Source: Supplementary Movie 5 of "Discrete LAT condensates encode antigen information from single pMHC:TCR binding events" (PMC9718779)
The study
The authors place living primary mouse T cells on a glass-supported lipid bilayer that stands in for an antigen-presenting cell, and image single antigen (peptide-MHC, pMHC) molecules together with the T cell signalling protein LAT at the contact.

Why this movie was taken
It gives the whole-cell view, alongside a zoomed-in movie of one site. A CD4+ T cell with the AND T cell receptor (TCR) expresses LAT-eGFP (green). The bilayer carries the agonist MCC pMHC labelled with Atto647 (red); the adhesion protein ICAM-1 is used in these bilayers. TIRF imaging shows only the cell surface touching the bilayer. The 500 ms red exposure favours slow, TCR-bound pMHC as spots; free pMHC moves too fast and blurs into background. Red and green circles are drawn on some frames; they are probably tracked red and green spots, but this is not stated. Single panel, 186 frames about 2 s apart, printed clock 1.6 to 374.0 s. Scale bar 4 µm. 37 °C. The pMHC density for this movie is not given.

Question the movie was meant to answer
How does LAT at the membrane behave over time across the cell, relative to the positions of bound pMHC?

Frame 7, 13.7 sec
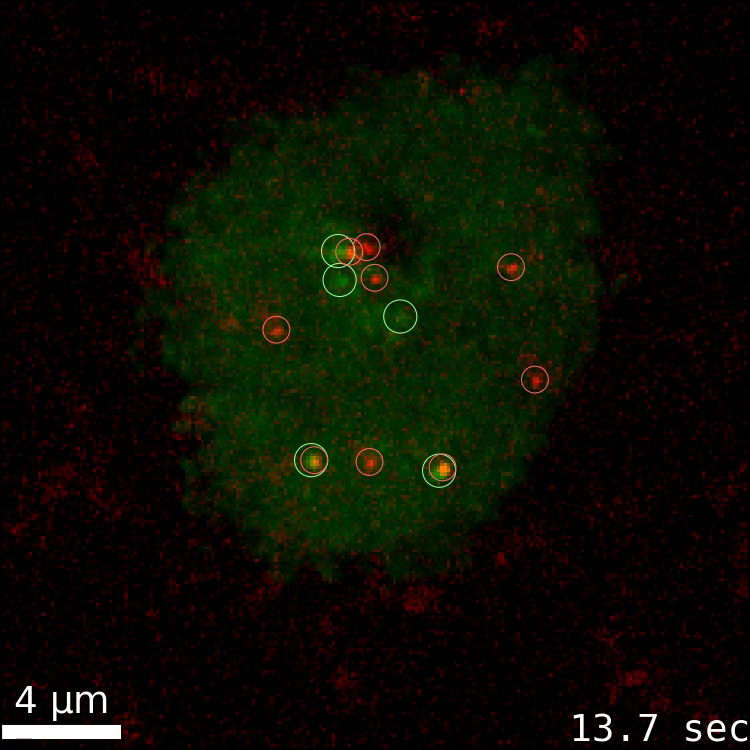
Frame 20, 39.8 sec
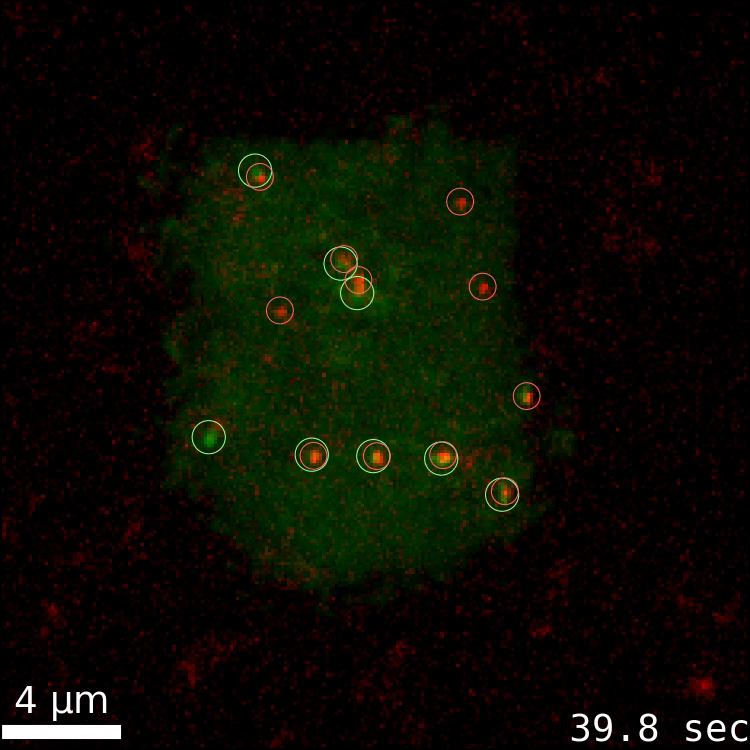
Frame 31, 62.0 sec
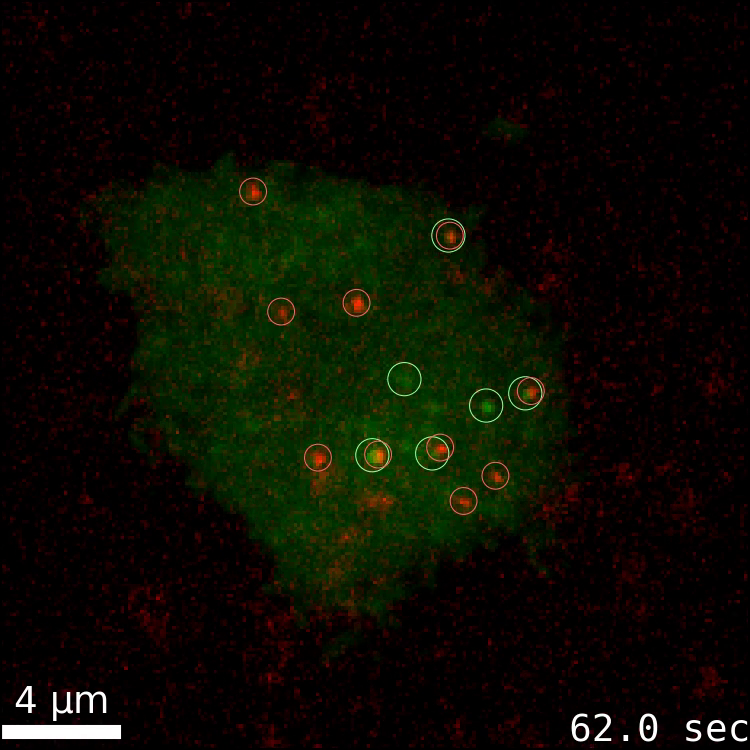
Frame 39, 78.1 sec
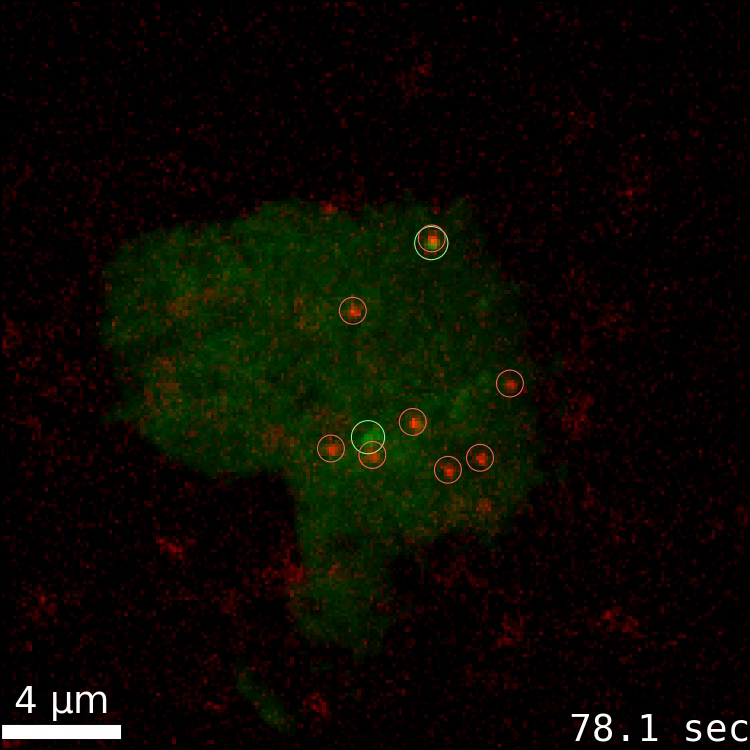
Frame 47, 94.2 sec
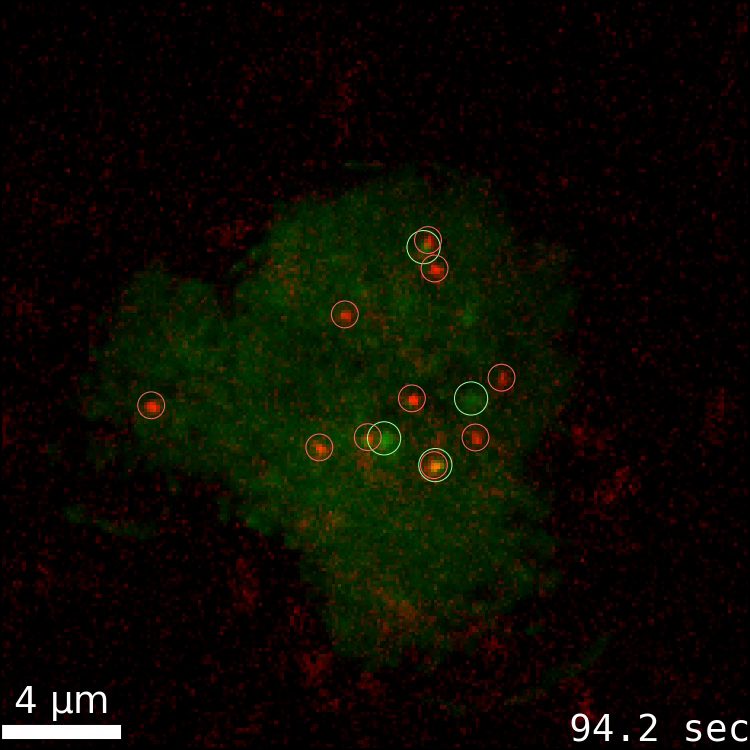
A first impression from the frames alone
LAT-poor patches repeatedly open directly beside held antigen, with LAT clusters absent or on the far side. LAT-poor patches recur at about 12–14, 118–128, 138–154, 193–245 and 289–344 s. In these frames a held pMHC usually lies at or within about 1 µm of the patch rim. Rim pMHC often lack LAT (most at 118–154 s, both at 299–344 s). Where LAT is present (11–14 s and 199–213 s), its centre lies on the side away from the patch. The notes treat the patches as membrane lift-off but do not test their link to antigen. TCR-pMHC bonds are known to span a much narrower gap than LFA-1–ICAM-1, so the cell might pin its membrane at a bound TCR while adjacent membrane buckles upward. Local endocytosis or actin pulling are alternatives. The association was judged by eye and is unquantified. Both features favour the cell interior, which could create it by chance.

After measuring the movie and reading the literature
Dark LAT patches tend to border held antigen
In the one T cell that could be tested, patches that lose most of the membrane signalling protein LAT lie beside bound antigen about twice as often as chance predicts, but the missing LAT clusters there look like ordinary ageing, and the cause was not tested.

Untested first: no membrane dye, RICM or actin channel accompanies this movie, and no second cell with tracked pMHC was available, so the cause of the patches and the generality of the association are open. Everything below concerns one cell.

The cell's footprint repeatedly loses LAT-eGFP signal in micron-sized interior patches: 120 of 186 frames, four main episodes with nearly clear intervals. The drop is deep, to about a fifth of the surrounding display value, and reversible, so bleaching or the drawn circles cannot explain it.

Are they placed beside held antigen? Moderately. In 111 of 150 patch-frames a pMHC lies within 1 µm. About 31% of tracked interior pMHC positions lie that close, against 14-16% in edge-matched, track-translated and whole-pattern nulls; moving the whole pMHC constellation rigidly per episode gives p=0.0015. The excess sits mainly 0.25-0.75 µm outside the rim. LAT clusters, analysed identically, show none. Against: only two of four episodes, and one of 25 tracks, pass p<0.05 alone.

The LAT half of the claim is not established. pMHC touching or inside a patch seldom carry LAT (0.07), but at 0.3-0.6 µm the fraction is 0.35, similar to 1-2 µm away, and age-matched differences are small and change sign. The source paper reports condensates of about 30 s that can fade before unbinding and no nucleation on old complexes. Far-side placement is mostly a constant offset between channels plus one nine-frame track.

Does antigen pin the membrane while its neighbourhood buckles? Undecided. In favour, newly opened patch area prefers pMHC neighbourhoods (43% vs 17%), and 3 of 3 longer-lived patches beginning in the movie opened within 0.07-0.81 µm of a held pMHC. Against, of all 21 fresh components only 4 did so within 1 µm, which is chance level; pMHC are not excluded from patches; one stays in or at a patch for ten frames; and diffuse red is nearly unchanged in patches, at twice the level outside the cell. Cell-associated background could mask a change. LAT alone cannot separate membrane height from LAT exclusion.

I favour a mobile interior detachment, invagination or clearance in the zone into which pMHC are carried (inference, about 60%). A bilayer defect is unlikely.

Movie 4 is this same cell. In Movies 2, 3, 7 and 8 patches are rarer and mostly peripheral or shallow. Figure 1f prints one patch without comment; keyword searches of text, supplement and peer review found no discussion. Figures 2, 4, 5 and Supplementary Figures 2-5 were not opened. Related papers were seen only as abstract openings. Verdict: a modest single-cell association with an unproven cause.

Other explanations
1) Pinning/buckling at a held TCR-pMHC (about 15%). For: enrichment at 0.25-0.75 µm; newly opened patch area lies within 1 µm of a pMHC seen 6 s before in 43% vs 17% matched null; the 3 fresh components that persisted in >=6 of the next 8 frames (48, 98, 138) began 0.07, 0.81, 0.67 µm from a held pMHC. Against: that persistence cut was chosen after the fact, and of all 21 fresh components only 4 (19%) began within 1 µm, no more than the 17% area null (one lasting 5 of 8 frames began 3.4 µm away; many of the 21 are one-frame detections); pMHC are not clearly excluded from the patch (0.026 vs 0.030 expected); track 18 stays inside or at the rim for 10 frames, to -0.53 µm; diffuse red in patches is 11.2, interior 12.0, outside cell 5.6, though cell-associated background would give the same. pMHC steps are mostly smaller than patch-centroid steps, but centroid steps include shape noise.
2) Shared central bias plus few independent tracks, no real link (about 20%). For: 25 tracks, one cell, two of four episodes p<0.05. Against: joint p=0.0015.
3) Bilayer/glass defect (under 5%). For: the same lab pixel was patch at frames 51-68 and 138-163. Against: LAT normal there between, patches move by microns, red map shows no defect.
4) Actin pulling, endocytosis, or centrosome/vesicle clearance: untestable here; overlaps with the best explanation.
5) Annotation or bleaching artefact: rejected; circles masked, patches reversible, one visible in unannotated Fig. 1f.

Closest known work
Nearest paper opened: PMC9718779 (the source). Same: this cell, a patch printed in Fig. 1f, centripetal pMHC transport, short-lived condensates that explain LAT-free old pMHC, small LAT offsets. Left as new: only the measured pMHC-patch proximity in one cell. Seen as abstract openings, not opened, so leads only: PMC4361759 (transverse T-cell membrane motions by TIRF/RICM), PMC8587899 (3D topography of the synapse), PMC4448150 (actin reduction and central TCR clustering in CTL), PMC6336795 (LAT and ZAP70-TCR domains separate in microclusters), PMC6628812 (topography-based TCR discrimination).

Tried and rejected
LAT absence as a patch effect: not established after age matching, and distance trend not monotonic. LAT on the far side: mostly a constant channel offset plus one track. pMHC exclusion from patches: not seen. Lift-off predicting reduced diffuse red: drop only about 7%; red texture similar, smoothed mean 12.5 in patch vs 13.4 interior vs 6.0 outside. All fresh patches nucleating at pMHC: 4/21, chance. Fixed bilayer defect: unlikely. Movie 4 as a replicate: same cell.

